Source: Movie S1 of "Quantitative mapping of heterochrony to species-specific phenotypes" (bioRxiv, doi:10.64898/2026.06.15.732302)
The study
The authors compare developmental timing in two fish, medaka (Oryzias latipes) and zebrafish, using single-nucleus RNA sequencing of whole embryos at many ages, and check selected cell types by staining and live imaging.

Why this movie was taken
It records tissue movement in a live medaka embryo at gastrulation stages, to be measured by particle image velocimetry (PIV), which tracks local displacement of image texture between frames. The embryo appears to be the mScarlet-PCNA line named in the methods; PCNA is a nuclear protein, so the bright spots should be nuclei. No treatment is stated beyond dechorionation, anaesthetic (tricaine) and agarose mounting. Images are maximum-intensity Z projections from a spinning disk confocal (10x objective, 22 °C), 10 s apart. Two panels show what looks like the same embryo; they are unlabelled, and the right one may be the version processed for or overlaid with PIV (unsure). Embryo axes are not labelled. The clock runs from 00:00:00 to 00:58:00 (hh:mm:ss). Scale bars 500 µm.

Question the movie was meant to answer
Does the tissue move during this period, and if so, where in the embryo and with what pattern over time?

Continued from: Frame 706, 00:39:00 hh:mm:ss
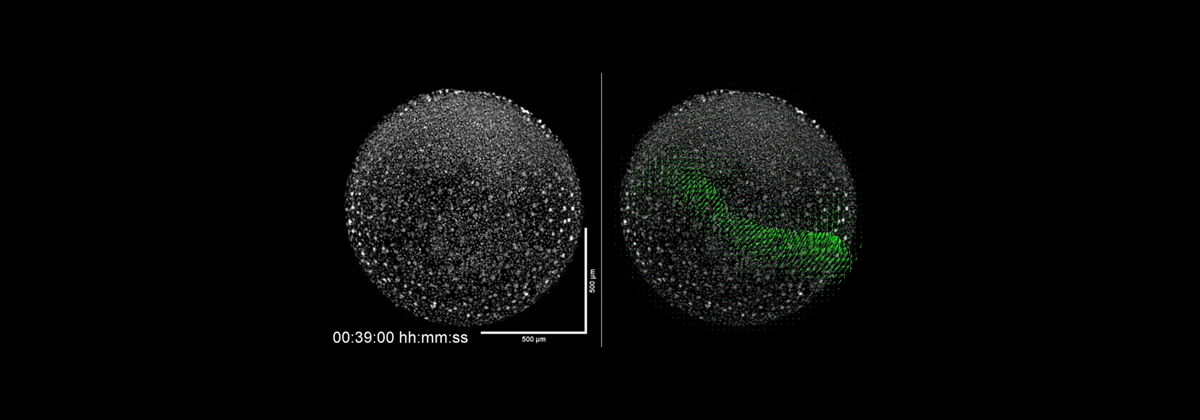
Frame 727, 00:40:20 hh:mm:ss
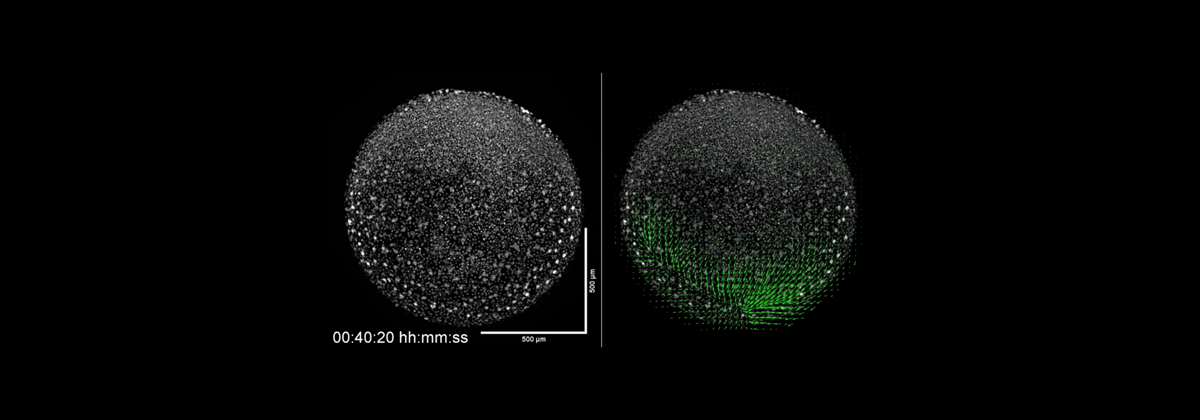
The sheet finishes its sixth wave, rests for less than 30 s, then fires a seventh. By 39:20 the sixth survives only as a band from mid-face to the still active flank. It advances there at roughly 5–7 µm/s, is already much weaker at 39:40 and fades by 40:00 beside the packed sector. The sheet is then nearly still, so even the last flank to be crossed fails at the same border, as expected if contractile cells thin out or tissue stiffens there.

At 40:20 tissue moves along lines meeting at a focus near the edge opposite the packed sector, and along a front of some 600–700 µm from there to the other flank. Shortening cells are probably pulling in uncontracted tissue almost to mid-face. So long a front within 20 s again suggests several initiation sites or arrival from the unseen side.

Onsets at about 35:50, 37:40 and 40:20 are closer together than the earlier five-minute gaps. Excitability may be rising, but three events could also cluster by chance.

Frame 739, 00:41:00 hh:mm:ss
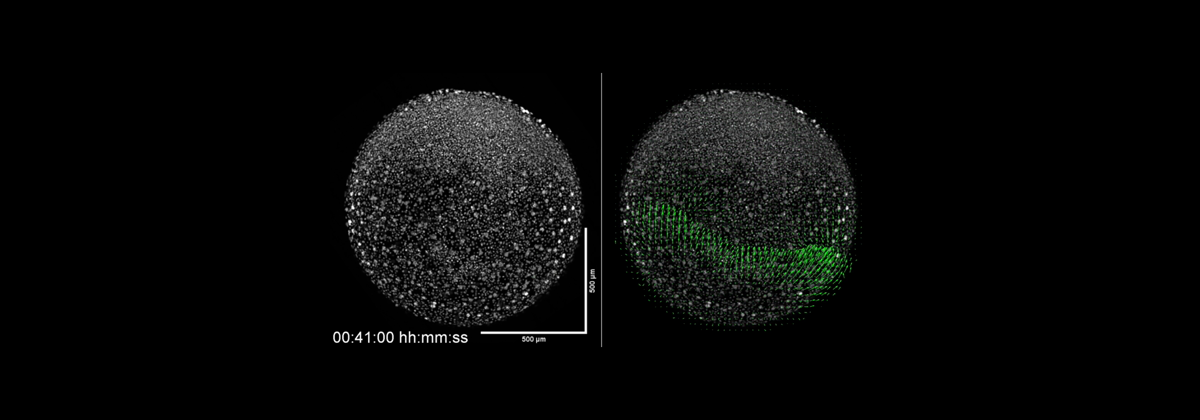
The seventh contraction wave sweeps across the large-nucleus half, with tissue moving far ahead of the front. Between 40:20 and 40:30 displacement spreads almost to the packed sector, several hundred micrometres ahead, while the front itself advances at an average of roughly 6 µm/s at mid-face over the next 30 s. This fits a slower relay of cell shortening that drags on elastic, uncontracted tissue much faster than the signal itself travels. Small nuclei move about as far as large ones, so the pull appears to carry deep cells as well as the larger-nucleus layer, though the projection superimposes them.

By 40:40 tissue is re-expanding behind the front near the original focus. By 40:50 the strongest motion is behind the line, and at 41:00 a band about 1 mm long and 150–200 µm deep remains, with little motion ahead and the starting region nearly quiet.

The front is furthest along on the flank away from the focus and bends near mid-face. That flank already had its own convergence line at 40:20, closer to the packed sector, so a head start explains the lead better than a slower relay in the middle. The packed sector again barely moves.

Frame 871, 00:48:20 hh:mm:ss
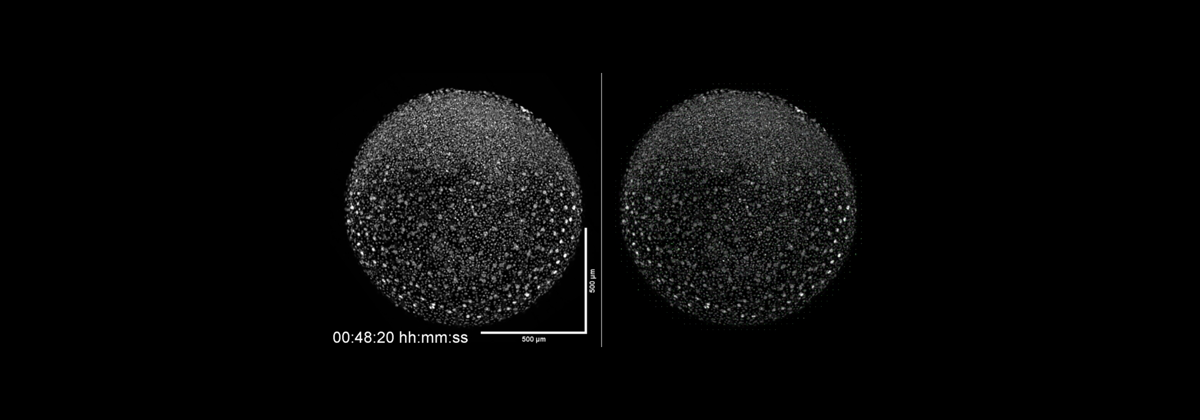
The sheet completes its seventh contraction wave and fires two more, at fairly even spacing. The seventh leaves only a trace on one flank at 42:10. By 43:10–43:20 an eighth is under way from near the edge opposite the packed sector, with shortening cells drawing in tissue across most of the large-nucleus half. At 43:20, well ahead of that front, a separate small contraction focus appears inside the face near the packed sector's border. By 43:40 it has opened into a ring, leaving a quiet disc that the main front reaches at about 44:00. The fronts do not cross each other, as expected if tissue just behind each is refractory, and the sheet has all but stilled by 44:40. So some cells can start a contraction within the sheet, perhaps triggered by the stretch from the oncoming wave.

A ninth begins weakly near the edge at 45:50, forms a band about 1 mm long nearing the packed sector by 47:00, and is over by 48:20. Onsets at about 37:40, 40:20, 43:00 and 45:50 are some 2.7 minutes apart. Rising excitability or faster recovery could explain the shorter gaps than before.

The ninth front lags at mid-face by roughly 200 µm. It began further from the packed sector there than on the flanks, so an earlier or nearer start on the flanks could account for this. Bright nuclei near the edge return to their places, so these waves produce little net movement.

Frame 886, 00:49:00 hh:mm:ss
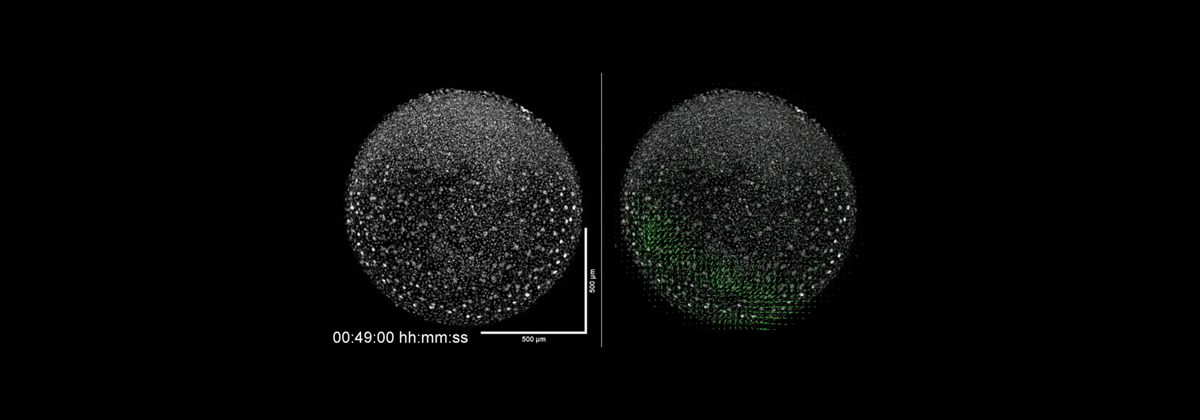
The sheet fires a tenth contraction wave, apparently from more than one site almost at once. Vectors stay near zero through 48:40. At 48:50 two weak patches appear about 400 µm apart, one on a flank and one nearer the edge opposite the packed sector. By 49:00 tissue moves along lines converging on a focus in each region, and together they form an arc of roughly 800 µm. Cells at each focus are probably shortening and pulling in their neighbours.

A relay at 10 µm/s could not link the patches in 10 s. Both foci also lie inside the visible face, which favours separate initiation over one front arriving from the unseen side, though a hidden front could have triggered both. Two meeting fronts could also explain the bends in earlier waves.

Onset comes about three minutes after the ninth, keeping the recent, roughly regular spacing even though the starting sites vary. The packed sector and opposite flank remain nearly still.

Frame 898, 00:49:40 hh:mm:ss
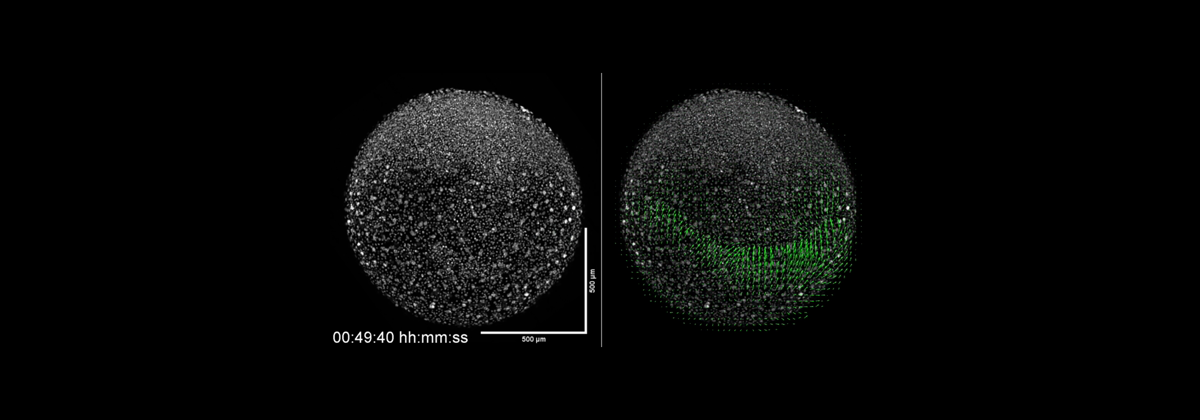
The tenth contraction wave joins its two starting fronts into one and sweeps across the large-nucleus half. By 49:20 the separate foci are gone, and displacement reaches the flank that was still at 49:00, several hundred micrometres ahead of the front. That flank now moves most strongly, probably because shortening cells nearby are pulling on elastic, not yet contracted tissue.

By 49:30 the seam has passed and strong motion lies behind it, as expected of re-expansion. At 49:40 a band roughly 1 mm long and 150–200 µm deep remains. The mid-face front averages about 8 µm/s, again consistent with a cell-to-cell relay.

Both flanks lead the middle. The flank focus seen at 49:00 can explain one arm, but no focus was seen on the other, so merging alone does not explain the bend; curvature or a front arriving from the unseen side may contribute. Fewer bright nuclei show near the starting edge, perhaps shifted in depth, so recoil there may be incomplete.

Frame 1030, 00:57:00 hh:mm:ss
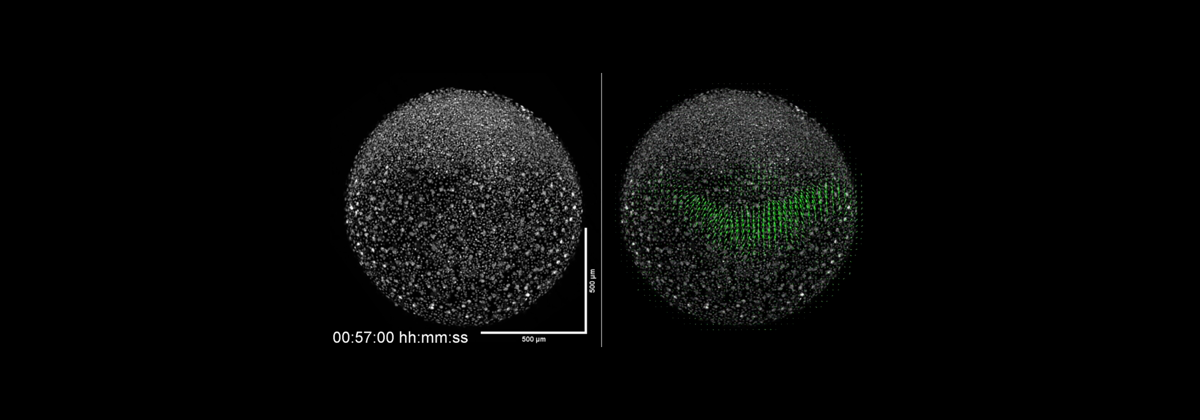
The sheet relaxes after its tenth wave, then fires two more. Vectors are near zero at 51:00 and 52:10, and bright nuclei are visible near the starting edge again, so their loss at 49:40 was only transient.

An eleventh wave begins at about 52:30. Within 10 s its convergence line runs along most of the outer large-nucleus half, from one flank past the edge opposite the packed sector to the other, drawing in tissue almost from the packed sector. So long a front again needs several sites firing nearly together or arrival from the unseen side. By 53:30 it is beside the packed sector and weakening; there it moves less than the twelfth at a similar position, although their peak strengths are alike. The relay probably lost force sooner.

After rest at 54:40, tissue at 55:50–56:00 moves along lines meeting at a flank focus, while a weaker patch lies roughly 500 µm away near the edge opposite the packed sector. This again favours more than one initiation site. By 57:00 a single bent band some 850 µm long crosses mid-face, faintly pulling tissue ahead. The centre still lags behind both flanks. The last gaps are about 3.5 minutes, so the rhythm persists but is not still accelerating.

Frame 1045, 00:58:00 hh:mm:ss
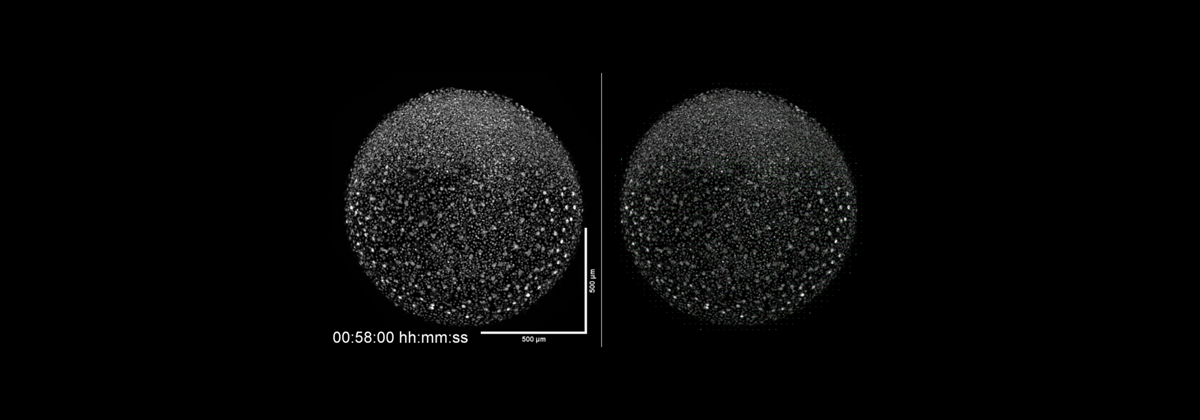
The sheet lets its twelfth contraction wave die at the packed-sector border and ends the movie at rest. The mid-face front averages roughly 7 µm/s after 57:00. Displacement has already weakened sharply by 57:20, shrinks toward the centre by 57:30 and is only a trace at 57:40. The leading flanks quieten first and the lagging centre last, as expected if each stretch fails on reaching a border with fewer contractile cells or stiffer tissue. Tissue crossed by this wave ends within about 2 µm of its starting place, so recoil is essentially complete, unlike after the first two waves.

Across 58 minutes, then, the tissue moves mainly in brief waves confined to the large-nucleus region: one in the first 21 minutes, eleven after. The packed sector barely moves with them and has not advanced; its border has instead drawn back by a few tens of micrometres, and the large bright nuclei once lining its outline have faded from view. Excitable, coupled surface or stellate-layer cells remain the likeliest drivers. PCNA shows neither calcium nor actomyosin, so the trigger, the contracting layer and the waves' function stay open.

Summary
A medaka gastrula wraps a sheet of small, probably deep-cell nuclei and larger, probably EVL, stellate-layer or YSL nuclei around its yolk. Over 58 minutes, twelve brief contraction waves crossed the large-nucleus region. One began near 00:40; after about 21 silent minutes on the visible face, others began near 21:40, 27:00, 32:00, 35:50, 37:40, 40:20, 43:00, 45:50, 48:50, 52:30 and 55:50. Most began opposite the packed sector or on a flank, spread at roughly 5–9 µm/s, faded near that sector's border and were over within about two and a half minutes. Tissue ahead was drawn toward the front and tissue behind moved back after it, as expected if cells shorten in turn, drag elastic neighbours and recoil. Small nuclei moved about as far as large ones, so deep cells were probably carried along. The speed excludes migration and fits a relay between coupled, excitable cells. The movie was made to quantify such contractions in the stellate cell layer, but PCNA shows neither the contracting layer nor its trigger.

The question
Yes, the tissue moves, and the movie answers this clearly for the visible face. Motion is episodic and concentrated in the large-nucleus half, while most of the packed sector stays nearly still. Local onset shows at 27:00, and broad bands cross the face at 37:00 and 41:00; the sheet is at rest from 02:30 to 21:30 and again at 58:00. Gaps were about five minutes from 21:40, irregular near 36:00–38:00, then roughly 2.5–3.5 minutes. The first two waves left tissue about 7–8 µm nearer the starting edge; the last left less than 2 µm, so recoil became more complete. The answer is partial for slow gastrulation flow, the unseen side, anatomical axes and mechanism. This is one anaesthetised, mounted embryo, so generality is untested.

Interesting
Waves start from varying sites, with two foci almost together at 48:50–49:00, and at 43:20 a separate focus inside the face that opens into a ring and meets the main front without the two crossing. This suggests distributed excitability with a refractory phase rather than one pacemaker. I am fairly sure of several sites, less sure whether stretch from one wave or a hidden front triggers another. Light-sheet calcium imaging of the whole embryo, with local ablation of starting sites, would test it.

Waves fade repeatedly at the packed sector, as at 37:20 and 57:20. The pattern is clear, but the cause is uncertain: fewer contractile cells, weaker coupling or stiffer tissue. Layer-specific membrane and myosin reporters, gap-junction block and laser cuts could separate these.

Between 00:00 and 58:00 the packed sector's border sharpens and draws back by a few tens of micrometres. Detected small nuclei fall by roughly 10–15% in the strip beside it but not across the rest of the large-nucleus half, and packed cells creep away at about 0.3–0.5 µm/min. Uniform bleaching is unlikely, because the packed sector does not dim. Deep cells may be converging slowly beneath the waves, but flattening, slight rotation or depth changes could mimic this. Tracking nuclei in the original Z-stacks, with and without myosin inhibition, would test both the flow and any contribution from the waves.

